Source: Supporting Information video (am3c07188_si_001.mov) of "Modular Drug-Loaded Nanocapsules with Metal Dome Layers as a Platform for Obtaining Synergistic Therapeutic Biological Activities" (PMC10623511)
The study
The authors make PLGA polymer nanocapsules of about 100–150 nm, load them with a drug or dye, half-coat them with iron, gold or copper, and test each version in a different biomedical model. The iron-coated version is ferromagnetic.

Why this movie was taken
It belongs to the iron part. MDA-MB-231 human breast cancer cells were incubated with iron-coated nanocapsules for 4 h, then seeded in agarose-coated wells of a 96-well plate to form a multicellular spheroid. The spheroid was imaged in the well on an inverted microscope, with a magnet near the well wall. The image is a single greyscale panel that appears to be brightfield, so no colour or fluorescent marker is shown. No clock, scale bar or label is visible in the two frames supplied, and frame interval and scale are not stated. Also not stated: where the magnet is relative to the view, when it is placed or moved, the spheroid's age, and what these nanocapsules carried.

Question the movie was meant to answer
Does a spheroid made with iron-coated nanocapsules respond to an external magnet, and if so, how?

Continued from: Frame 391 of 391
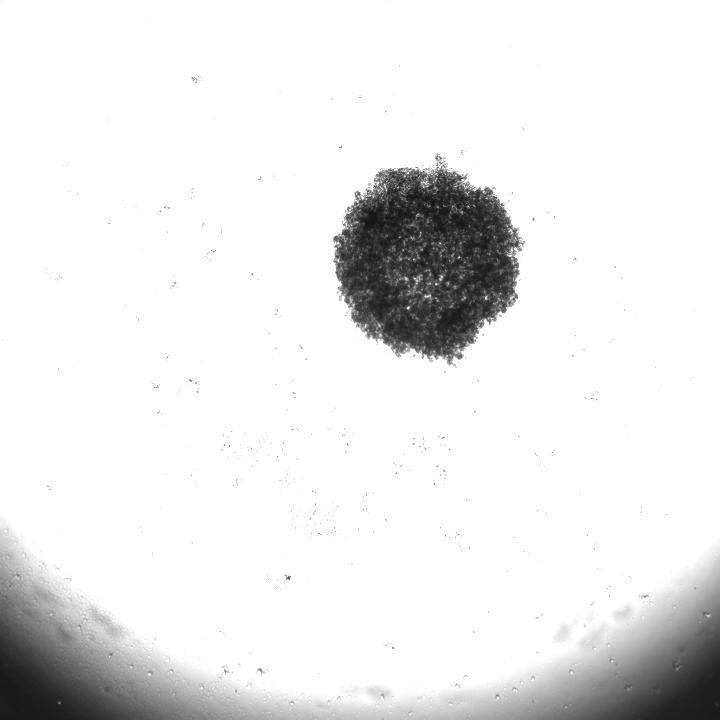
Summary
MDA-MB-231 cells, denied a firm grip on agarose, hold on to one another and behave as one cohesive aggregate. Closely related iron-capped PLGA capsules were seen inside these cells after 4 h [PMC9933591]; iron taken up or bound here would let a magnet's force pass through membranes and cell–cell or matrix contacts to the whole mass. Times are frame numbers, as no interval is given, and the playback repeats many images, so speeds over a few frames are unreliable.

The spheroid turns clockwise by about 132°, pauses around frame 107 and has just begun to turn back by 116. It then turns counterclockwise until about frame 278, ending within about 3° of its starting orientation. During frames 116–198 it also travels about a fifth of its diameter toward the visible well edge. A second clockwise turn is under way by 289, stays slow to 341, then runs four to five times faster and is still going at 391, about 132° further on.

Its rim and interior turn together, and its outline and attached cell tag persist throughout. Such reversals in strongly damped medium imply a changing drive, probably a moved magnet, rather than inertia.

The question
Partly answered. The spheroid moves as a body: it mainly rotates, reverses twice and shifts modestly, without visible tearing, stretching or shedding. Frames 1, 107, 278 and 391 mark the turns through the tag's position; 116–198 show travel past still debris; 341–391 show sustained fast turning. Reversible turning with small travel fits an off-centre pull on unevenly distributed iron. Compass-like alignment is less certain: the related capsules keep almost no magnetisation without a field [PMC9933591].

The movie does not show the magnet, however, and lacks a no-magnet or iron-free control. Flow is not excluded, although loose specks near the rim mostly lag behind it, as if the spheroid drags the medium. Nor does it show simple attraction: travel changes direction, and the magnet's side is unknown.

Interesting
The tag and rim lobes survive both reversals. Integrin–matrix contacts may make this line, which elsewhere forms loose spheroids with minimal E-cadherin [PMC13116449], more cohesive than expected, or the load may be small. I am confident of the persistence, not the cause; integrin blockade or calcium removal under a calibrated field would test it.

A compact, opaque clump (clearest at frames 106–116) stays on one flank and, during 116–149, travels with the spheroid without turning with it. It is probably a loosely held body above or below the cells: dead cells, debris or capsule aggregate. I am fairly sure it slips, but unsure what it is. Z-stacks with iron and viability staining would identify it.

In the first reversal (116–149) the spheroid swings about a nearly fixed place a little under half a radius from its centre, whereas most of the fast clockwise turning is closer to its centre. One patch may grip the agarose, or the pull may simply have been off-centre. My confidence is low. Timestamped magnet positions, flow-tracer beads and a non-adhesive coating would separate these, alongside iron-free spheroids.

